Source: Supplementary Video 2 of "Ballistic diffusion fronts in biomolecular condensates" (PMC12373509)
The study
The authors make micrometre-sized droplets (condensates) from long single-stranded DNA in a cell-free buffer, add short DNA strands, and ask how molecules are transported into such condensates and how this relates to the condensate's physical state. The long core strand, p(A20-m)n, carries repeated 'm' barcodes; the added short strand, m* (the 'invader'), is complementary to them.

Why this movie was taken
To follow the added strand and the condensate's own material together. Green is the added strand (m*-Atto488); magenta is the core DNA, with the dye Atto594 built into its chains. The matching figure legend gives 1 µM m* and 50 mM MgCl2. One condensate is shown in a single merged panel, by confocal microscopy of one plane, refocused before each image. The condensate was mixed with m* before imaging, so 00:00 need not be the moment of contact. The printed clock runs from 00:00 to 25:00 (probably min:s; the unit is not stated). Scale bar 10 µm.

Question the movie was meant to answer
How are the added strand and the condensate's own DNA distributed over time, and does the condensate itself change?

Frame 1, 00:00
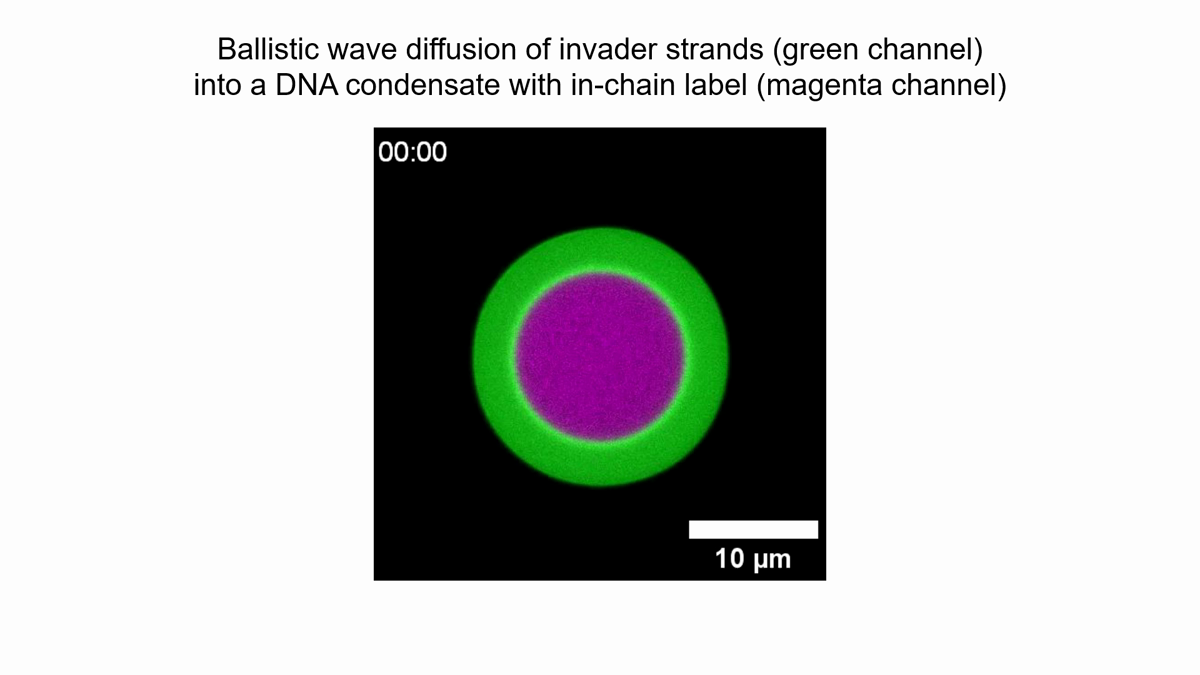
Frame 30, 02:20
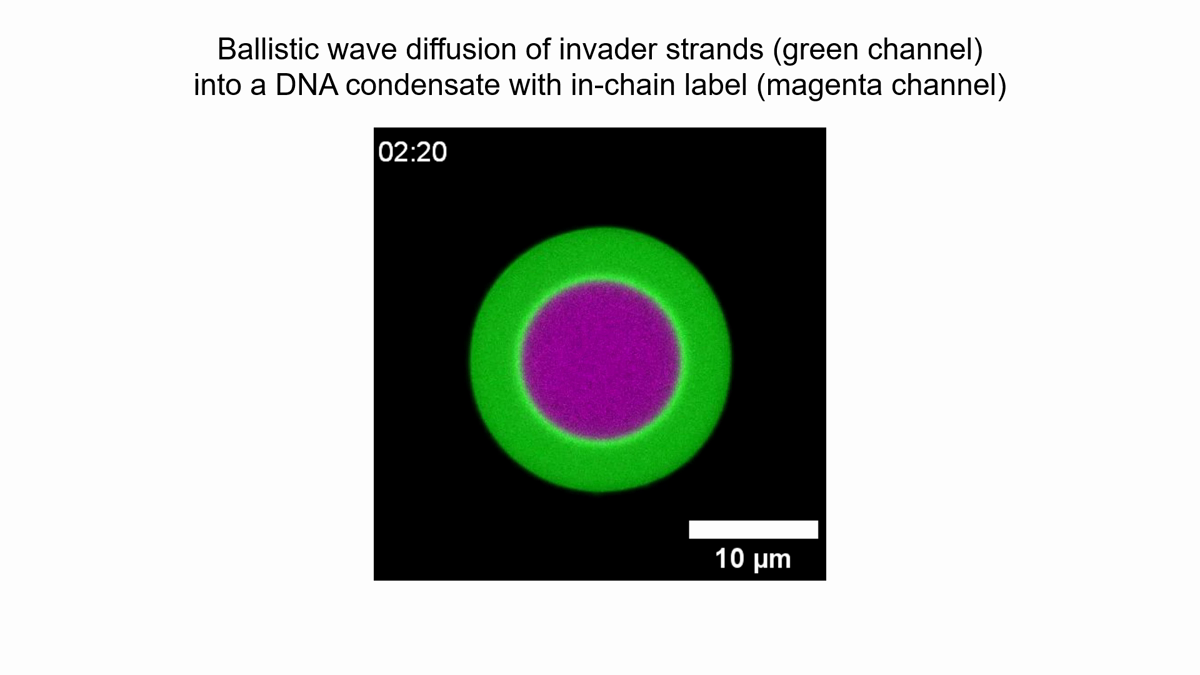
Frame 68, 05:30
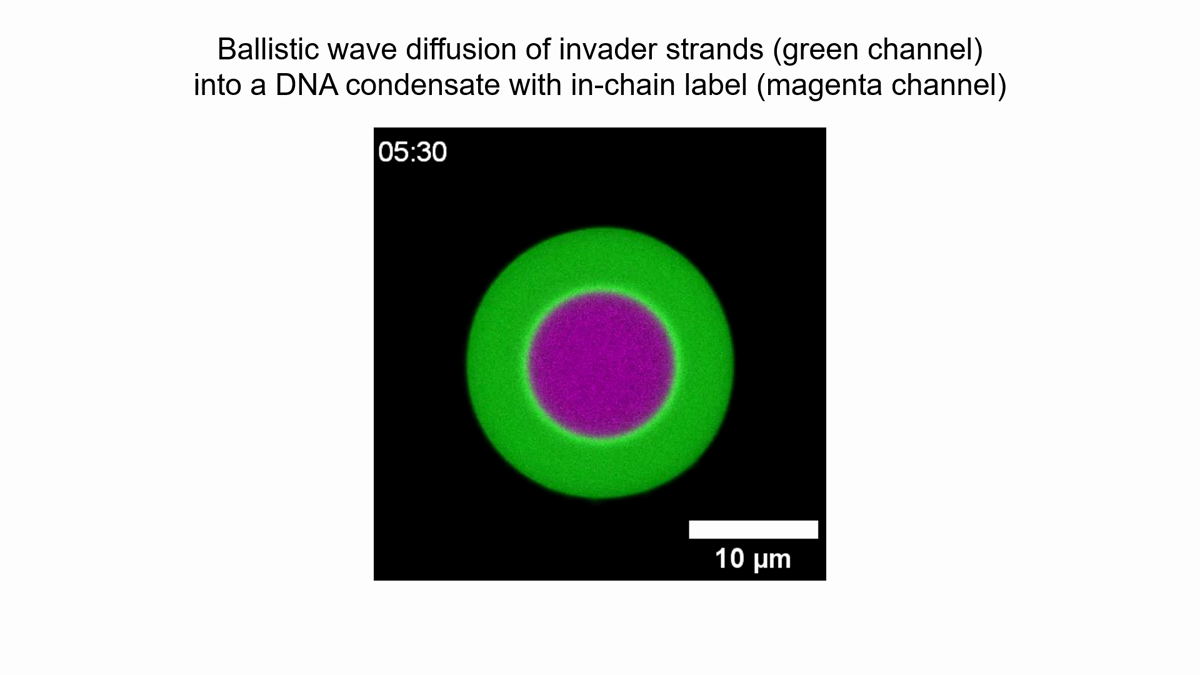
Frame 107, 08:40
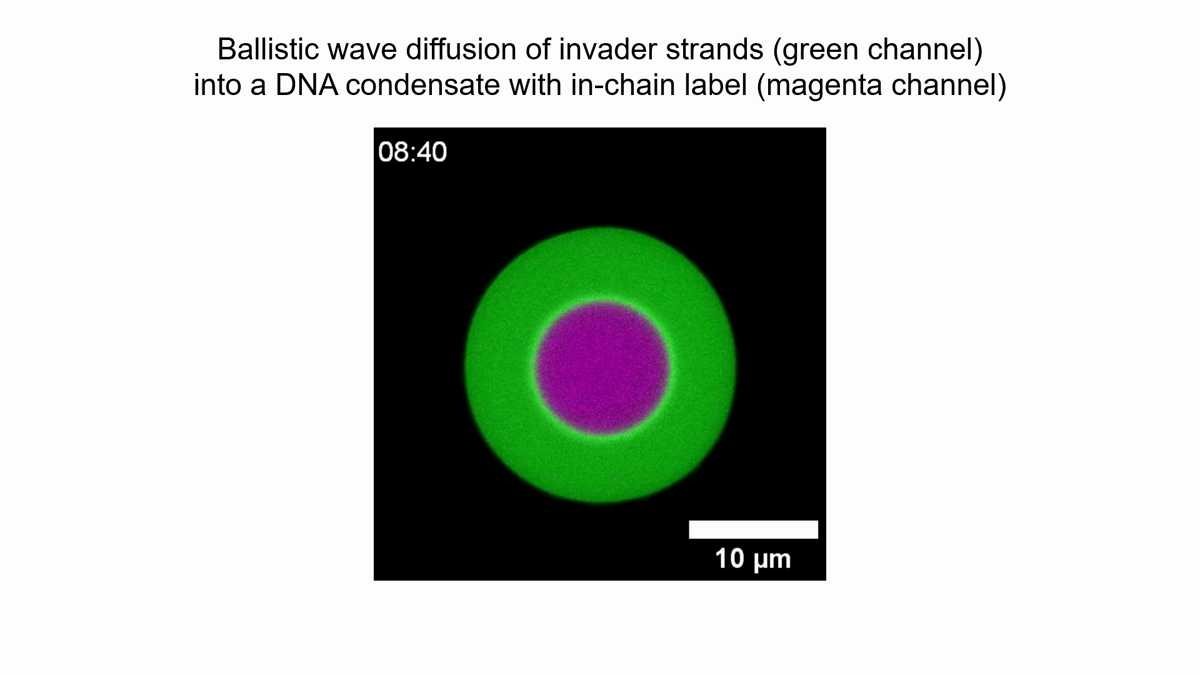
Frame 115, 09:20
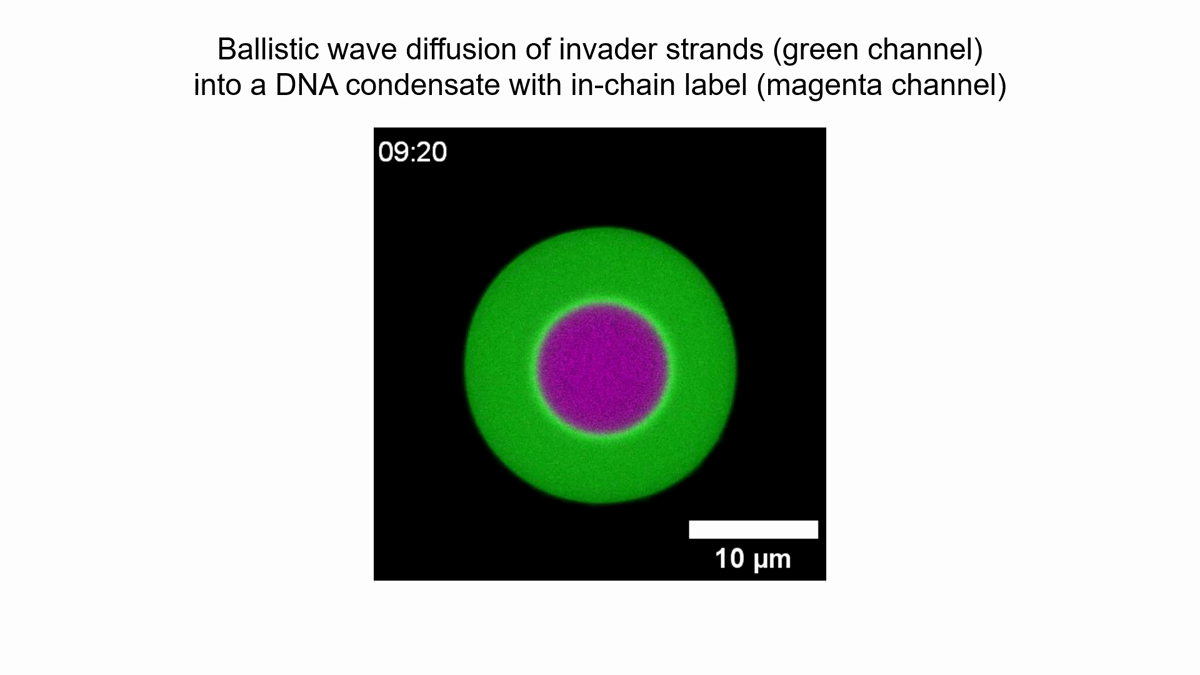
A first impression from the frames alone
Front speed scales roughly as 1/core radius, as expected if m* supply through the shell and from the buffer both limit it. Seen: front speed times core radius stays near 0.85-1.05 µm²/min while the radius falls from about 6.4 to 1.4 µm (0.16 µm/min at about 5.5-6, 0.20 at 4.2, 0.26 at 3.5, 0.4 at 2.4, 0.7 at 1.4). My notes tested only interface-limited conversion and shell diffusion with an undepleted bath, and neither fitted. Buffer supply was left out. Established: steady shell diffusion in a sphere adds a term R(1-R/Ro) to 1/speed, and supply from unstirred buffer adds a term R². If the two resistances are comparable, 1/speed becomes nearly proportional to R over the whole course, with little fixed interface term. Inference: at 1 µM m* feeding a barcode store that may be millimolar (assumed), depletion of the nearby buffer is plausible. The apparently constant early speed could then arise without a special ballistic mechanism. The first interval is somewhat faster than a strict 1/R law, and 1/R alone does not identify the cause.

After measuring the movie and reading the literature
In one droplet, core area shrinks steadily
In one DNA droplet being invaded by short DNA strands, the untouched core lost cross-sectional area at a nearly steady rate, so the front sped up as the core shrank; limited delivery of strands could explain this but was not tested.

The decisive tests of the proposed cause could not be run: the buffer signal is clipped to zero, and no movie offers flow or matched droplets of different size. The one available magnitude test went against simple buffer supply.

What is seen is solid for one droplet. Short strands (m*) convert a dense DNA core into a swollen shell behind a sharp front. In 151 distinct images the core's squared radius falls almost linearly under five of five front definitions; speed times radius averages 0.87-0.97 µm²/min and the exponent is 0.46-0.50, where constant speed demands 1. The product starts near 1.1, dips to 0.84 and returns to 1.0, so the law is approximate.

It does not generalise as stated. All three other condensates speed up, but none follows 1/radius throughout: Video 1 does only after about 8 min, the membraneless droplet drifts downward, and the 25 mM magnesium droplet departs strongly.

The supply reading is partly supported. Interface resistance alone is the best fit in none of four condensates, and an R² term is needed in all four. Shell plus R² is better than interface plus R² in three and ties in one. Yet the weights differ between movies, the shell term vanishes at 25 mM, and two of four fits want some interface term. In the main movie an interface of about 2 min/µm plus R² is not excluded. The R² term could be buffer, membrane or depletion; the membraneless droplet needs it too, so a membrane is not the only cause.

My simplified rerun of the authors' model accelerates much less than the movie, but no supply simulation gave a flat product either. A lone droplet at 1 µM m* and 1 mM barcode should run about 6.5 times faster if buffer diffusion limited it. Collective depletion could close that gap (total barcode 0.4 µM), by inference only. Experimental speeds in Fig. 4j rise about as [m*]^1.1 by eye, favouring supply, but flatten from 4 to 5 µM, and fitted resistances do not fall with m* across movies.

This droplet may be atypical: it runs faster than the paper's 1 µM mean, and its outer growth is too small for fourfold swelling, so plane or shape effects remain possible.

The paper reports late acceleration with a geometric reason, and its model fixes m* at the surface. I found no speed-radius law there. The nearest other paper opened, PMC11424094, already treats dilute-phase limits on condensate exchange. What remains new is one measured R² curve and an untested explanation.

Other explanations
1. Interface-limited ballistic front with late geometric convergence (authors' reading), about 20%. For: finite front width; 3D simulation accelerates. Against: constant interface resistance alone is best in 0 of 4; fixing it at 3 min/µm or more raises main-movie rms at least about 3-fold. My rerun omits swelling flow, so it is not a complete test of their model.
2. Interface about 2 min/µm plus R² resistance, about 25%. For: main-movie rms 0.24 min, 0.11-0.18 after 4 min; ties best at 25 mM; Video 4 prefers some interface. Against: worse than shell + R² in 3 of 4. Not excluded.
3. R² term is the A20/T20 membrane, not buffer: mathematically degenerate at nearly constant Ro. Against as sole cause: membraneless Video 4 (1 of 1) also needs the term. Untested in core-shell droplets.
4. Time-dependent conditions (local m* changing, polymer relaxation). R and time are collinear within each run. Against: speeding-up comes at broadly similar R although runs last 24, 35 and 68 min. The dip and recovery of v·R could be this.
5. Plane or shape artefact, about 10%. A fixed offset from the core's equator leaves the R² slope unchanged; a drifting one does not. Refocusing was manual. The slope of Ro³ on Rc³ is 1.3, 1.0, then 0.5, where fourfold swelling predicts about 3; Videos 1 and 4 give 4-6. Unresolved, and it counts against using this droplet as typical.

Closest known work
PMC12373509 (opened; source): same fronts and late acceleration; read as constant speed with geometric end effect. Left as new: R² falling linearly in one condensate, and a supply-resistance reading.
PMC11424094 (opened at passages; nearest other paper opened): condensate exchange limited by dilute-phase flux, internal mixing or interface, with a dilute-phase time c_den R²/(3 c_dil D). Same resistance idea and R² scaling; differs in being FRAP of whole droplets, with no binding front or shrinking core.
PMC5312762 (not opened; abstract only): constant-speed type II diffusion from concentration-dependent diffusivity; no spherical supply analysis in the abstract.
PMC6318656 (not opened): DNA hydrogel swelling on probe recognition; different material.
Untested memory: shrinking-core model, d² evaporation law and antibody penetration of spheroids share the mathematics; searches 33 and 38 returned no direct match that I opened. After these, only the application to this condensate remains new.

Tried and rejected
Buffer depletion: green outside is exactly 0 at every radius in 4 of 4 frames, clipped, so uninformative. First segmentation used wrong panel limits, replaced in a check. Green-peak tracker failed in Video 4 and late in Video 1; inner green edge used there. Video 3 times are approximate (about 7.9 s per frame from its clock). Supply simulations with D=16, low m* or shell only did not give flat v·R. No directional difference in 8 sectors. Strict 1/R as a general law rejected: 0 of 3 other condensates; in Video 1 it fits no better than shell alone (2.1% against 2.0% of duration).

